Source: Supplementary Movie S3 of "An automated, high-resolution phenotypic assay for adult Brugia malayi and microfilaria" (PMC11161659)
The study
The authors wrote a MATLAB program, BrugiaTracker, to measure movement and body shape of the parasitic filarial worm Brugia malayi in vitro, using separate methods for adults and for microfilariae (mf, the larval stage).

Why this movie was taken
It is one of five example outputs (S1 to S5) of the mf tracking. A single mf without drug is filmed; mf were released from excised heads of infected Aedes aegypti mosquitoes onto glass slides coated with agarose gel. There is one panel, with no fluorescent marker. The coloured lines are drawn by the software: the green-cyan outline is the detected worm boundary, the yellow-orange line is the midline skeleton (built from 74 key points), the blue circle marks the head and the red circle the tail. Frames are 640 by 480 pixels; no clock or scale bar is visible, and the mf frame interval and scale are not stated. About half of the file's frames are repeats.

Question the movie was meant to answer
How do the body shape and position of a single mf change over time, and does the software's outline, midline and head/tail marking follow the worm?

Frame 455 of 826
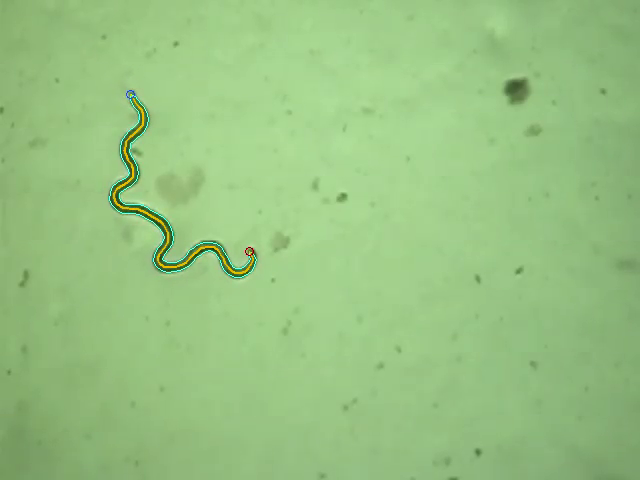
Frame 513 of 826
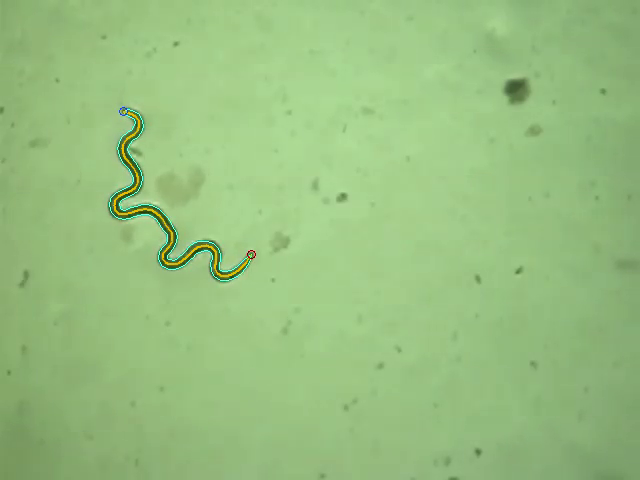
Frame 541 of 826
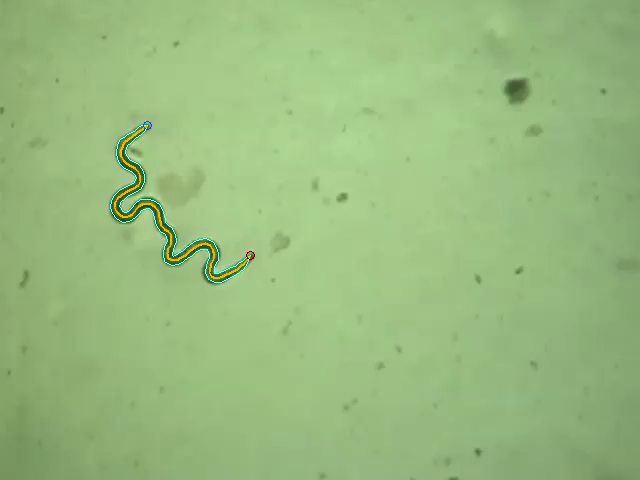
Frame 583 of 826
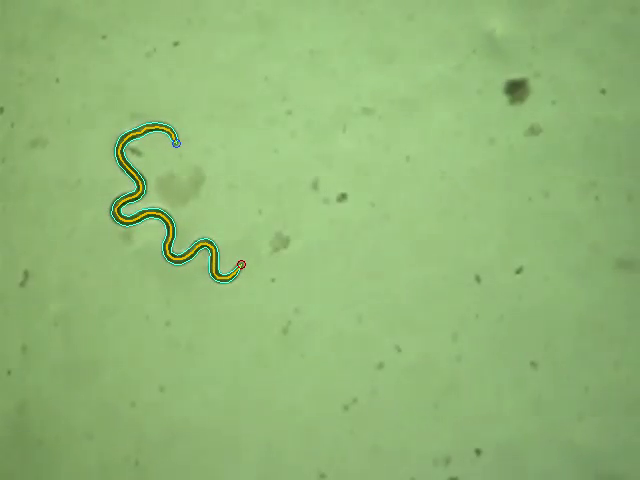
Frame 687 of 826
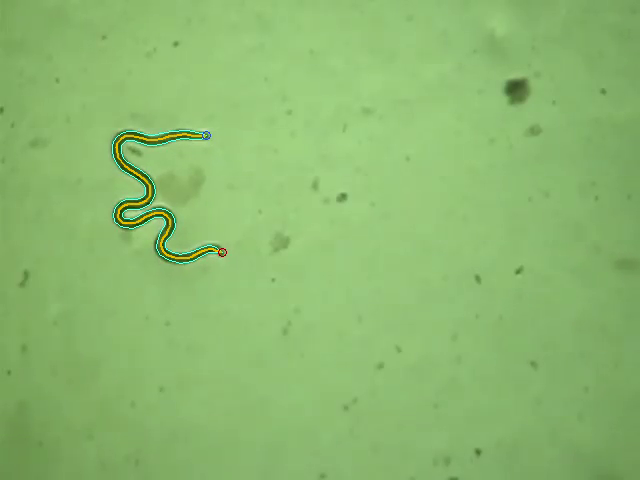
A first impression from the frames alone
A bend born in the body during reversal, not at the head, stays at one agarose site for about 380 frames. Seen: the anterior stretch is nearly straight at 423. By 447 it has two new tight bends. The one nearer the head then stays within about one body width of the same agarose site along the direction of travel until 823. It outlasts the end of the first reversal, the forward crawl and the second reversal while the body slides through it both ways. The notes call it 'first bend' in separate intervals and do not link it to its origin. Inference: a bend made during withdrawal can become the main anchor for later movement, so bend position may be set by the substrate or groove as much as by the nerve circuit.

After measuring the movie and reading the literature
Retreating filarial larva sometimes folds a mid-body bend
In 5 of 24 backward movements of filarial worm larvae a new bend formed in the middle of the body instead of coming from the head or tail, and in this movie one such bend then stayed near one spot on the gel while the body slid through it both ways, just as an ordinary head-made bend beside it did.

Tests that could not be run come first. What drives the folding, and whether a groove in the gel or the nerve circuit holds the bend in place, needs muscle, force or gel-stiffness data that these movies do not have. One test that could be run went against my simplest account: in all 24 reversals counted, the front of the body retreats faster than the rear, yet only 5 of 24 produce a bend in mid-body. Withdrawal may allow such a bend but does not by itself predict it.

What is seen is clear. The source paper says that bends in these larvae generally start at the head and travel to the tail. In this movie the stretch about a quarter of the way down the body is nearly straight at frame 423. As the head pulls back, a bend of new sign grows there in place, reaching 0.05 per pixel by frame 459. The head's own bend of that sign stays separate and disappears, and no wave arrives from the tail. The reader's 'two new bends' needs correcting: the partner grew from a head-made ripple, mostly before the retreat.

The new bend is one continuous feature from 415 to the end. It wanders 4.7 px rms, with a full range of about 1.5 body widths, while 61 px of body slides through it both ways. The camera view does not drift.

It is not a special anchor. The head-born bend next to it is as steady (4.8 px) and lasts longer, while the partner drifts about 31 px. Across movies, 6 of 9 mid-body bends and 15 of 26 head-born bends hold their site better than the body piece that carried them; in S5 only 1 of 4 does. Fixed sites are what low-slip crawling gives, as already described for C. elegans. Anterior bends in an earlier reversal here faded.

Mid-body birth itself recurs: S1 once in 5 reversals, S2 once in 2, S5 twice in 3, S4 never in 7, and here once in 7. S2 and S4 were scored with head and tail labels swapped, which I infer from probing and travel. The five cases all fall among the 15 longer retreats.

Figures 6-8 and the supplement do not show bend origins or sites. The nearest other filarial report describes tail-to-head curves in backward motion. What is left as new is a counted exception to the head-origin rule in five worms, with unknown cause and thresholds chosen afterwards.

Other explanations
1. Growth of a pre-existing ripple, not a true new bend. FOR: bumps on either side came from the head, and the dip is traceable at 405-420. AGAINST: curvature at that place was about zero and changed sign. About 15%; partly true for the partner bend.

2. Passive buckling under compression. FOR: several short bends grow together while the rear is still. AGAINST: the free head is the fastest part, so nothing obvious pushes it. About 12%; not testable here.

3. Normal backward wave from the tail. FOR: reported in related larvae. AGAINST: none seen arriving at 423-460. About 8%.

4. Dark particle pins the bend. FOR: it is a few pixels away. AGAINST: the neighbour without one is as fixed; births in S1 and S5 have no particle in view. About 3%.

5. Head-born bend come back: rejected, separate track. About 1%.

6. Drift or tracking artefact: drift 0.05 px or less, and visible in the pictures. About 1%.

7. For the anchoring: a groove specific to the reversal bend. AGAINST: head-born neighbour rms 4.8 against 4.7 px, and the 6 of 9 against 15 of 26 count.

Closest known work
Nearest opened: PMC11161659 (source). Same animals and movie; gives head-origin as the general rule. Left as new: counted mid-body births (5 of 24 reversals).

PMC1177976 (opened): L. sigmodontis infective larvae. S-curves run tail to head when moving backwards; some larvae undulate with poor coordination. No in-place birth, no bend sites.

PMC3391229 (opened): C. elegans on agar. Curvature made in the head segment; posture is a piece of the trail with little slip; on reversal the worm 'often retraces part of its track'. This already covers the anchoring part; head-only origin is assumed.

PMC4277086 (opened for groove, backward and reversal words only): nothing relevant found.

PMC7986531 and PMC6145852 (abstract openings only): C. elegans circuits for fast and backward undulation; leads, not tests.

Ten searches found no report of mid-body bend birth in filarial reversals; that is a limited search, not proof of absence.

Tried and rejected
'Reversal-born bends are special anchors': rejected. 'Front-faster-than-rear speed explains when bends are born': not supported, since it is in 24 of 24 reversals but births are in 5. Return from the head: rejected. Tail-to-head wave: not seen. Drift and repeats: excluded. Real body shortening: not claimed, because measured length tracks curvature in every movie (r -0.80 to -0.94), as midline smoothing would also give. S1 397-563: dropped, shortcuts at self-contact. The 24-reversal count uses thresholds I chose (front speed below -0.2 px/frame for 10 frames; birth at fraction 0.13-0.87 from curvature below 0.015); they were set after seeing the named bend.

